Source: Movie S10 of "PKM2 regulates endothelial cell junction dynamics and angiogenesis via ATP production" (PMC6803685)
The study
The authors lower the level of PKM2 (pyruvate kinase M2, which makes ATP in the last step of glycolysis) with siRNA, or inhibit it with the drug shikonin, in cultured human umbilical vein endothelial cells (HUVECs) and in mouse retinas. They test its part in cell-cell junctions, migration and blood vessel sprouting.

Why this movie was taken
It is the PKM2 siRNA condition of a pair; Movie S9 shows control siRNA. Live HUVECs in a 2D monolayer carry VE-cadherin-EGFP from a lentivirus (green), which reports the adhesion protein VE-cadherin, including at the junctions between endothelial cells. Single panel, confocal fluorescence. The caption mentions no VEGF for this movie. One frame per minute, 20 frames; the printed clock (hh:mm) runs from 00:00 to 00:19, so 19 min. Scale bar 10 µm.

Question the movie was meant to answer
How do VE-cadherin and the cell-cell junctions behave over time in PKM2-silenced endothelial cells, compared with control cells?

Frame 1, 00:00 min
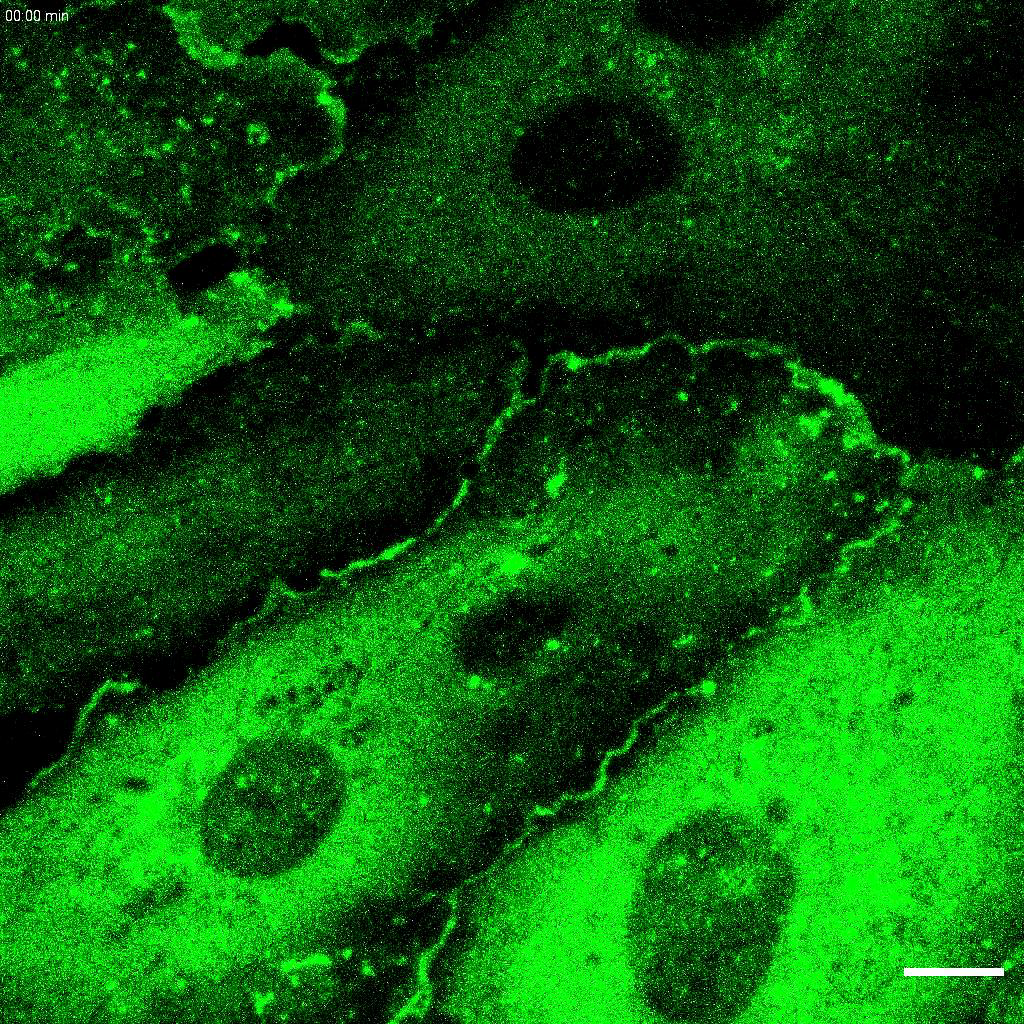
These HUVECs form a monolayer sealed partly by VE-cadherin, whose extracellular domains bind the same protein on neighbouring cells while its tail connects through catenins to actin. Such junctions are normally in constant turnover: actin pushes and pulls the membranes, and VE-cadherin is internalised, recycled or replaced. Actin remodelling and vesicle traffic both consume ATP, so silencing PKM2 asks whether junction movement and VE-cadherin turnover depend on this glycolytic supply.

At the start, the cells still hold VE-cadherin at their contacts. The elongated central cell has thin, wavy junctions along both flanks, interrupted by weak stretches, and a broader patch around its rounded end, where membranes probably overlap. Bright puncta cluster just inside that end and in the upper-left cell; they may be endocytic or secretory vesicles, or small surface clusters. The diffuse signal around the darker nuclei differs greatly between cells, most likely reflecting uneven lentiviral expression, and can hide junctional protein in the brightest cells.

Dark openings beside some contacts, notably near the upper-left cells, could be real intercellular gaps or thin or poorly expressing cell margins. The junctions are therefore present but discontinuous; a single frame cannot tell whether they are stable or remodelling, nor attribute this pattern to PKM2 loss without the control.

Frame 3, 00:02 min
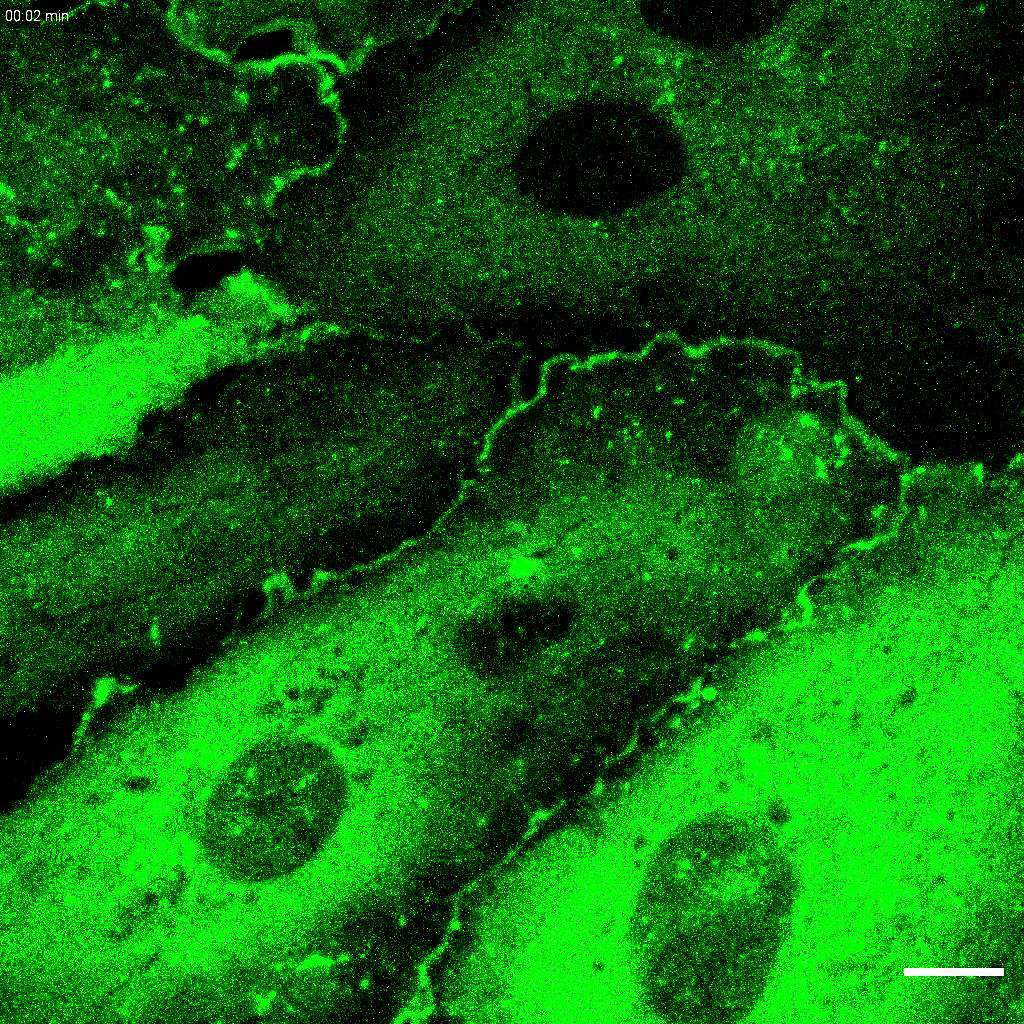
The silenced cells are still reshaping their junctions within a minute or two, so PKM2 knockdown has not frozen them. At the central cell's rounded end, the broad VE-cadherin patch first becomes a looser, uneven sheet and then narrows to a thin, angular line. In other endothelia, actin-driven lamellipodia slide over a neighbour, lay down VE-cadherin plaques and then retract, gathering the protein into the junction (PMC7815704); this narrowing probably reflects such an overlap collapsing, although VE-cadherin removal or a small focus shift could contribute.

Change differs along the same cell. Just below its tip, broken VE-cadherin segments widen and then join into a more continuous line, while on the lower flank a continuous wavy stretch breaks into short pieces, and the brightest stretch of the upper flank loses about 40% of its VE-cadherin signal without yet breaking. These opposite outcomes, in cells whose diffuse signal does not fall, favour local remodelling over a uniform focus change. Small puncta rearrange within a minute, consistent with vesicle traffic, yet the bright cluster near the central dark region persists. Both upper-left openings remain, but the upper one narrows while VE-cadherin brightens along its rim, as if that contact were closing. How this pace compares with normal cells needs the control.

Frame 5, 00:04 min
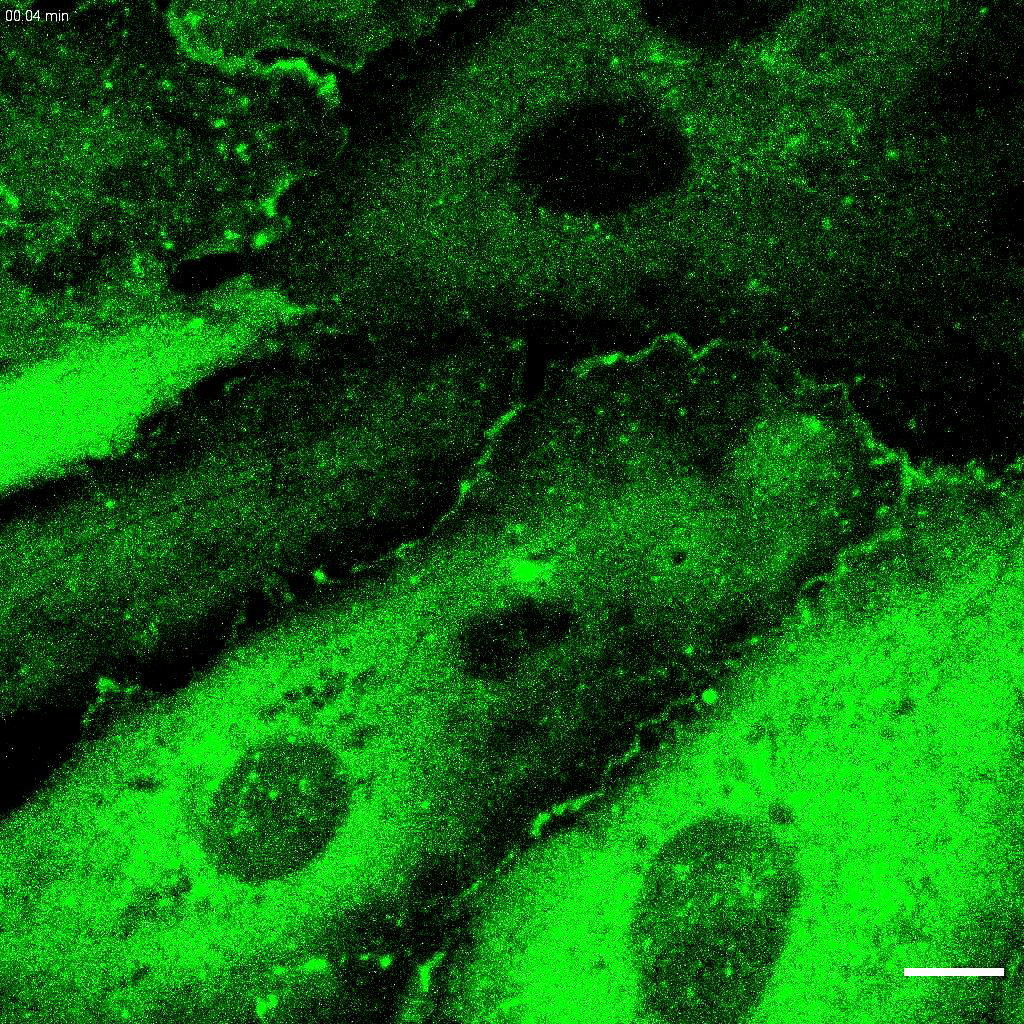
The silenced cells close one contact and then lose VE-cadherin along others, so the loss is local rather than general. At 3 min the upper of the two upper-left openings disappears as the VE-cadherin band beside it thickens, probably one margin sliding over the other; by 4 min it is back as a thin slit, so that contact is mobile. The lower opening persists.

The central cell's upper flank meanwhile thins and breaks stepwise, its folded lower stretch fading first, and the curved outer border of the upper-left cell nearly disappears at 4 min. Local endocytosis or dispersal of VE-cadherin clusters under actomyosin tension could do this. The field also dims slightly at 4 min, so part of the fading may be focus, but the strand below the corner slit and the line around the rounded end stay readable, and the shoulder below the tip forms an unbroken line at 3 min before thinning.

As the upper-flank line breaks, small dark spaces open along it and the dark void behind that flank enlarges, consistent with margins parting. Where the central cell meets two neighbours, a dark slit lined by VE-cadherin on both sides loses much of that lining. On the lower flank, by contrast, one short segment becomes thicker and brighter.

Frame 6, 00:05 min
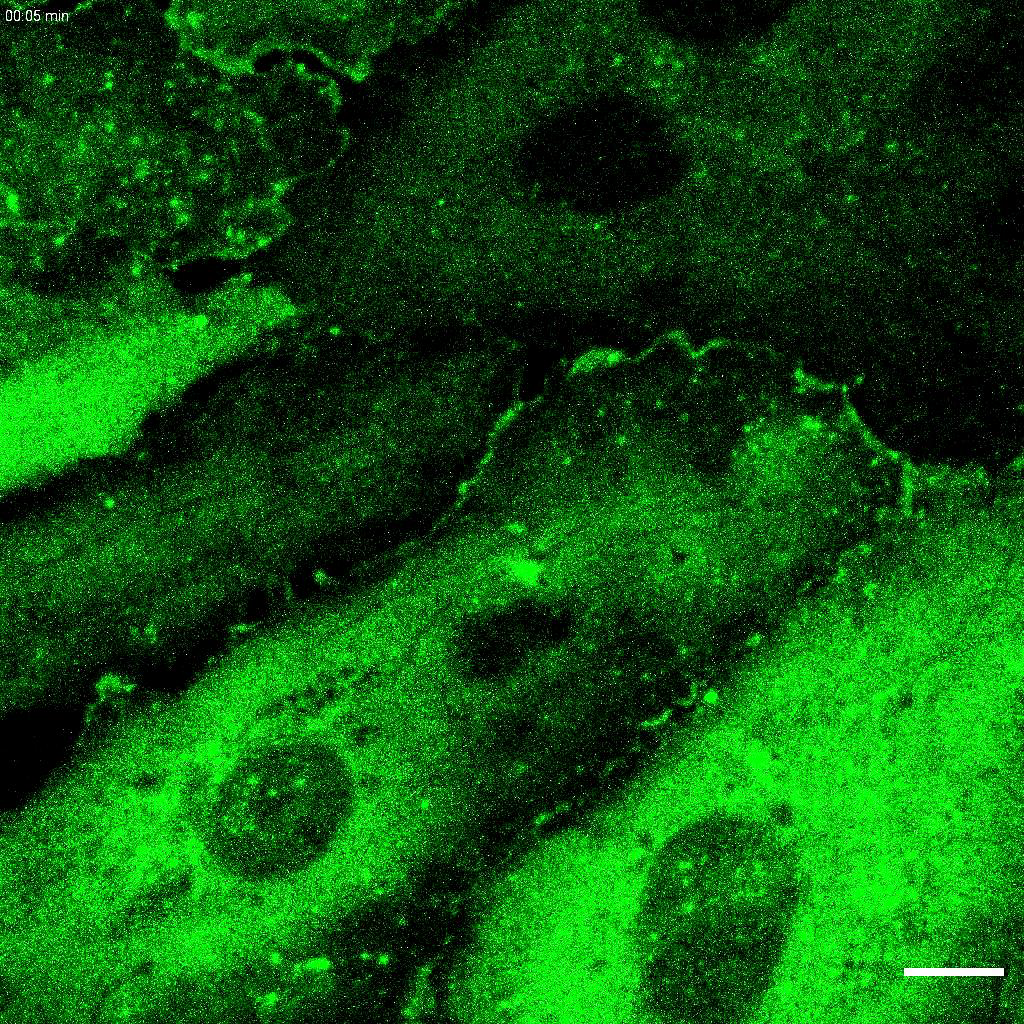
The silenced cells redistribute VE-cadherin between contacts: some are strengthened while others break. On the central cell's upper flank, the strand below the corner slit lengthens toward it and a short segment beyond broadens into a small leaf-shaped patch, perhaps a membrane overlap. At the rounded end, ragged pieces become a smoother, brighter, nearly continuous line, possibly as clusters merge under cortical tension. The lower flank does the reverse: its thickest stretch fragments, though a short piece nearby thickens, and the line on the shoulder below the tip breaks.

Farther back on the upper flank, the thin line fades, leaving dark spaces crossed by fine VE-cadherin strands. These may be tethers between separating margins, but dim, thin cytoplasm could look the same.

The upper-left cell's heavy VE-cadherin band thins as the adjacent slit widens, so that contact may be parting, while the lower opening shrinks to its smallest yet. Focus is uneven in this frame: the upper-left cell brightens as the large bright cells dim and the central cell's organelles blur. The losses on the central cell's flanks are therefore uncertain, whereas the strengthening at its rounded end runs against the dimming and is probably real.

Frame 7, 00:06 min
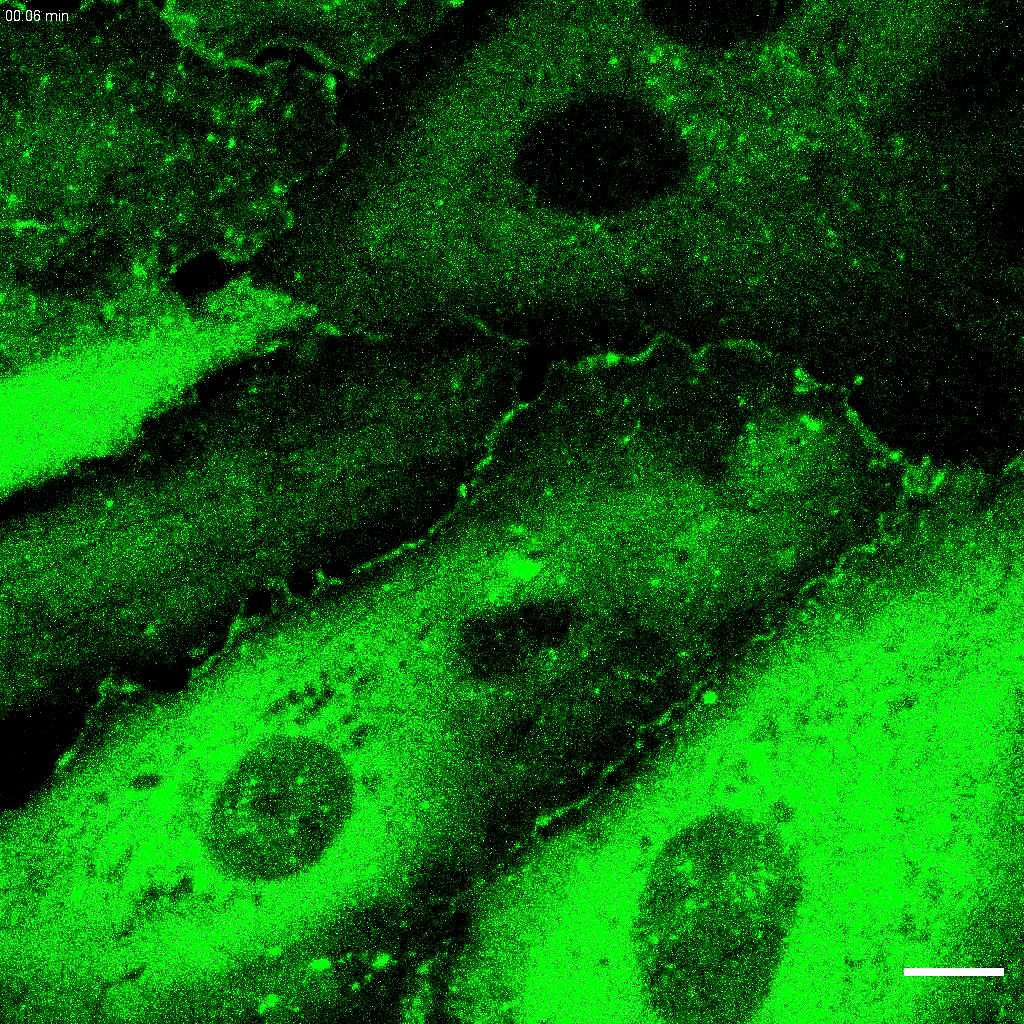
The PKM2-silenced cells still hold part of the VE-cadherin that had faded by 5 minutes, but not all of it. Fine junction lines reappear together along both flanks of the central cell and along parts of its left neighbour's upper border, while small dark organelles sharpen and cytoplasmic signal rises. Rebuilding so many contacts within one minute is unlikely, so a return of focus probably explains most of this. Even in this clearer view, the brightest stretch of the upper flank has only about half the VE-cadherin signal it had at the start, so a real net loss remains there.

The clearer view also strengthens the case for real gaps: on the upper flank, VE-cadherin strands now border small rounded openings, as expected where tethers hold separating membranes together. The corner slit is slightly wider than before.

Some remodelling still looks local. The leaf-shaped patch thins to a line with a bright spot, perhaps as an overlap retracts, even as neighbouring junctions sharpen. Beside the rounded end, a simple strand becomes a looped, ragged cluster, probably folded or ruffling membrane, although the focal shift may reveal part of it.

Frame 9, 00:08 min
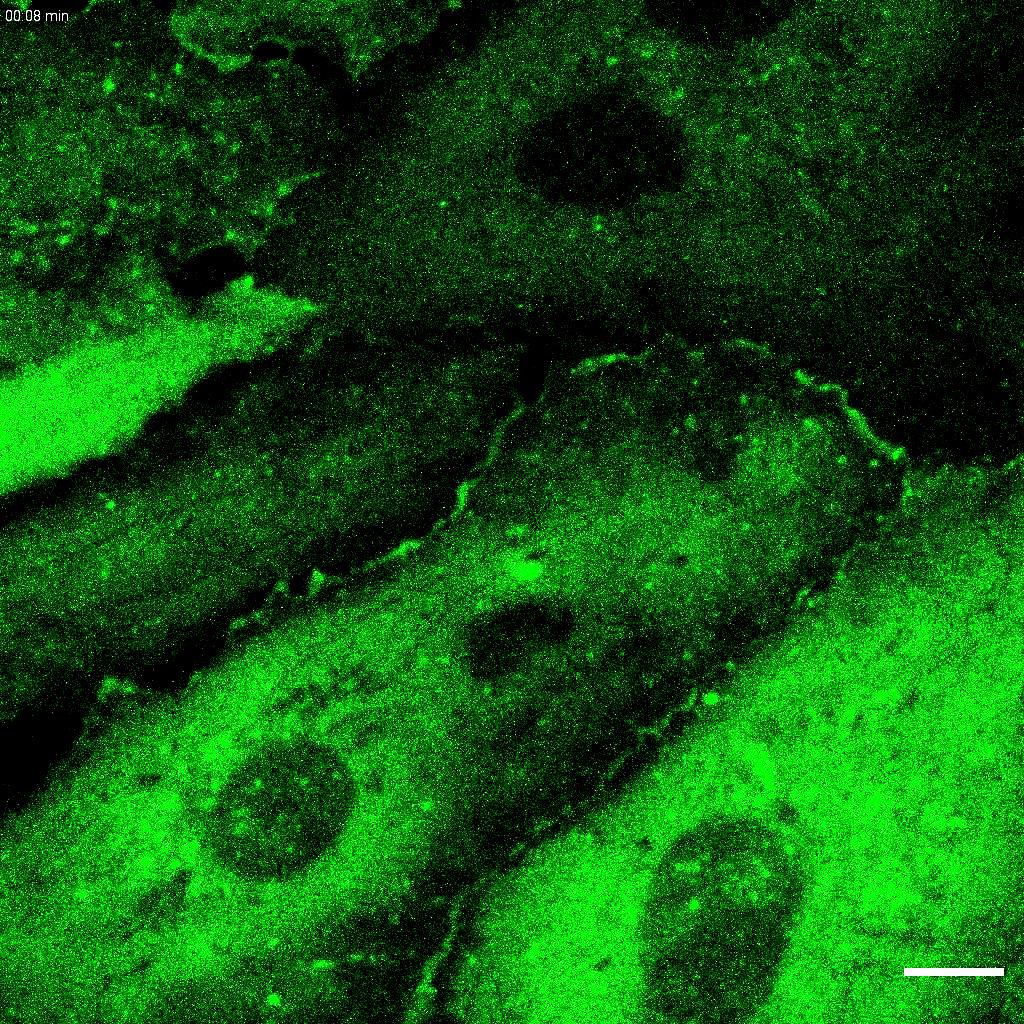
The silenced upper-left cell begins to part from its neighbours, while the central cell keeps reshaping individual contacts. The slit beside the upper-left cell reopens and by 8 minutes a dark space runs from it down along that cell's outer border, where the VE-cadherin line is no longer visible. The opening below it grows by about half over the same two minutes, to roughly 14 µm². Several margins drawing back together suggest tension or cell retraction; the 8-minute frame is blurred, but that cell's interior does not dim, so focus alone fits poorly.

At the central cell's rounded end, broken VE-cadherin pieces join by 8 minutes into a smoother, thicker line, perhaps clusters merging as the membrane is drawn taut, and the strand below the corner slit also brightens. The ragged cluster beside the tip persists at 7 minutes, then largely disappears, consistent with a fold flattening or retracting, though it may have left the focal plane. Near the lower edge, another contact changes from patches into a long strand by 7 minutes.

On the upper flank, the rounded openings narrow while their VE-cadherin borders gather into small triangular tufts, probably tethers being remodelled under tension. The strand behind them fades and leaves a darker space. The corner slit persists with less lining.

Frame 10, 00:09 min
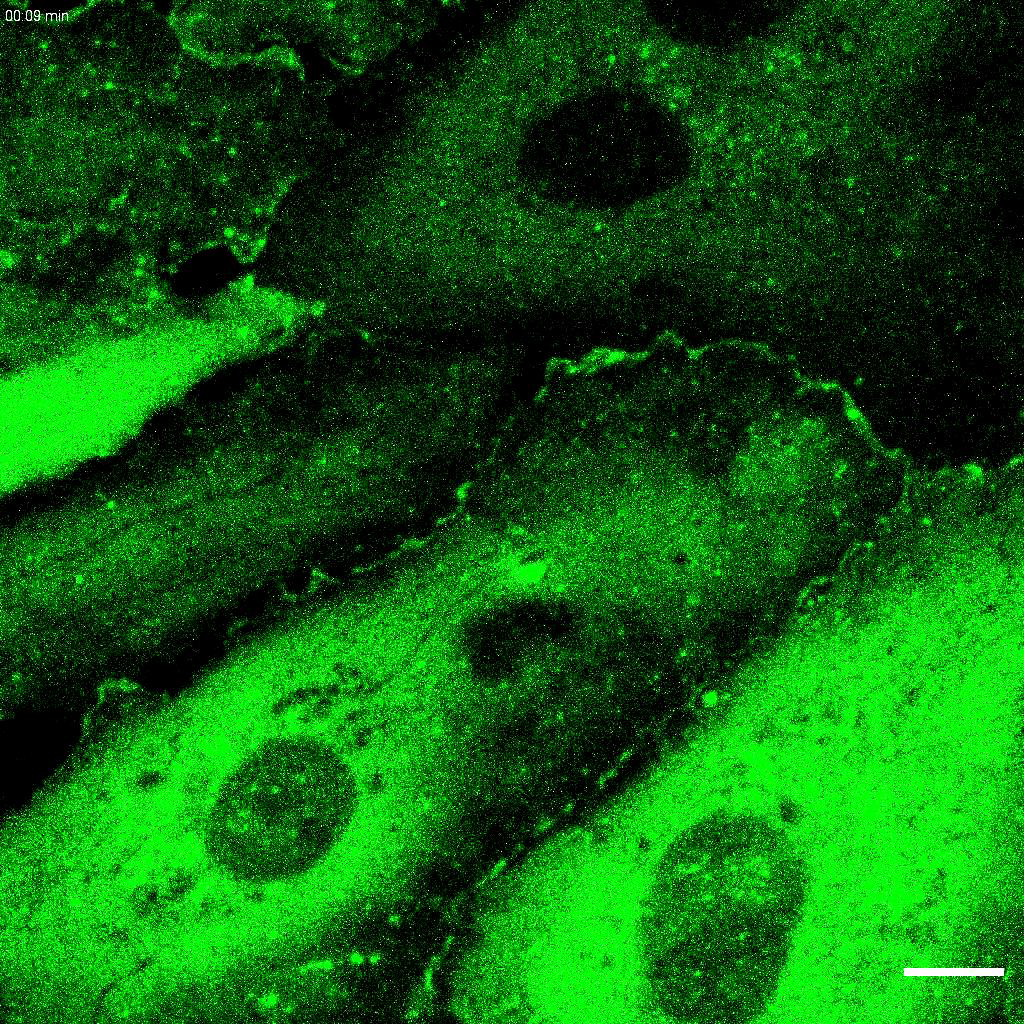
The silenced cells build and lose VE-cadherin on neighbouring stretches of one border. Along the top edge of the central cell, separate pieces join within a minute into a nearly continuous, scalloped line running to its rounded end, and the lining on its own side of the corner slit returns. On the opposite side of the slit the lining is lost, and the strand that ran down from it fades to a short remnant, so the slit opens further into a wider notch. This contact seems to be unzipping downward from the corner.

Sharper organelles and brighter cytoplasm show that focus has returned, so some of the new continuity may be recovered view. The strand's loss in that clearer frame fits focus poorly and suggests local dispersal or uptake of VE-cadherin, unless that contact sits at another height.

Farther back, the triangular tufts resolve into thin, folded strands, so their gathering was probably partly blur. The dark spaces between them grow, strengthening the case for gaps. In the upper-left cell, VE-cadherin along the upper band shifts over one small opening, consistent with an active margin, while the dark space along its outer border and the larger opening below both persist.

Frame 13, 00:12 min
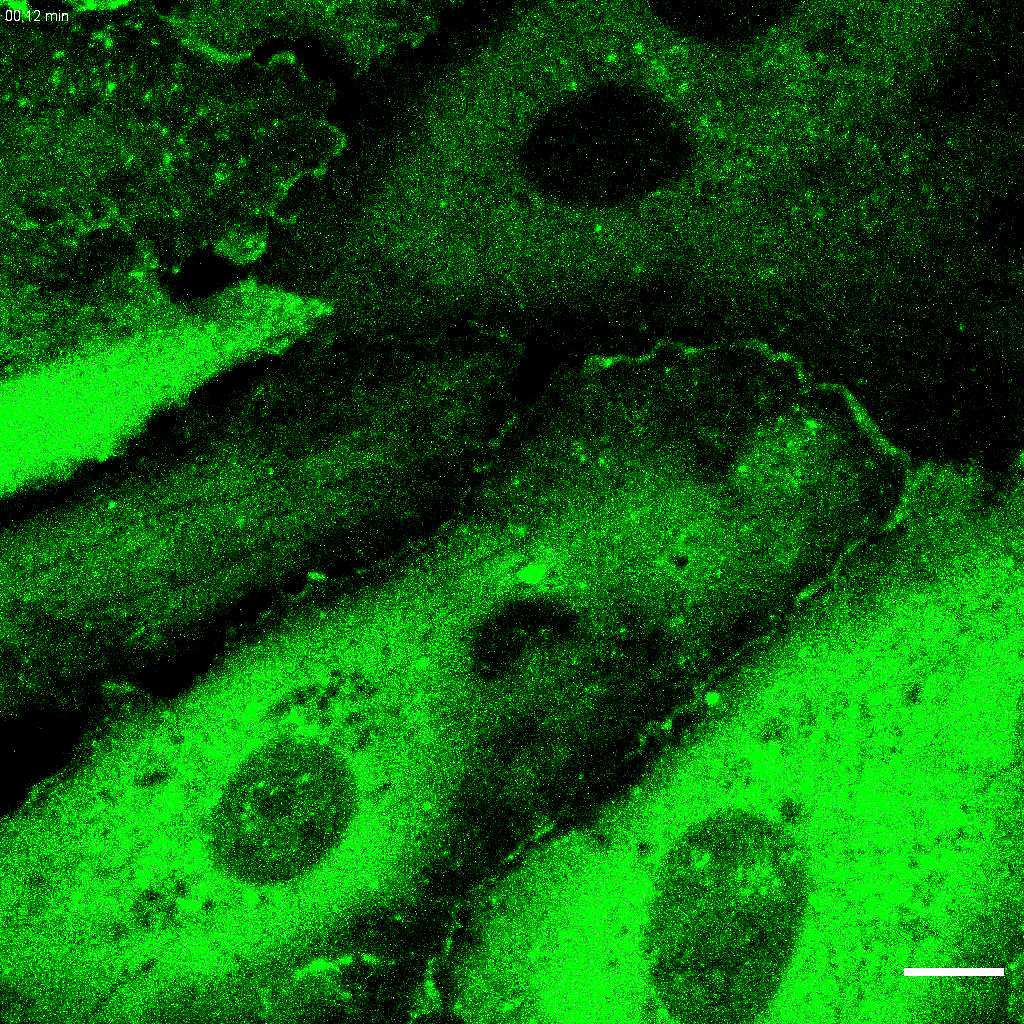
The silenced cells strengthen VE-cadherin contacts at the central cell's rounded end while losing them along its upper flank. Around the tip, the line thins and fragments at 10 to 11 minutes, then by 12 minutes becomes a smoother strand that continues onto the lower flank, perhaps as clusters merge and cortical actin straightens the membrane.

On the upper flank, folded strands first gather into a brighter wedge, then shrink to a small remnant beside a more continuous dark space. Nuclear edges and organelles stay fairly sharp, so focus explains this less well than before; tethers probably condensed and then detached or were internalised, widening the gap. The corner slit keeps widening as the remains of its lining fade, so separation spreads along this border from two places.

The upper-left cell regains a scalloped border from 10 minutes and, by 12, a rounded lobe at the edge of its lower opening, suggesting membrane protrusion. In other endothelia, VE-cadherin-poor sites trigger small lamellipodia that close such gaps (PMC7815704), and the lobe could be such an attempt. Beyond this cell's outer border, however, the dark space is larger at 12 minutes than at 9, so its contact with the neighbour has not been restored.

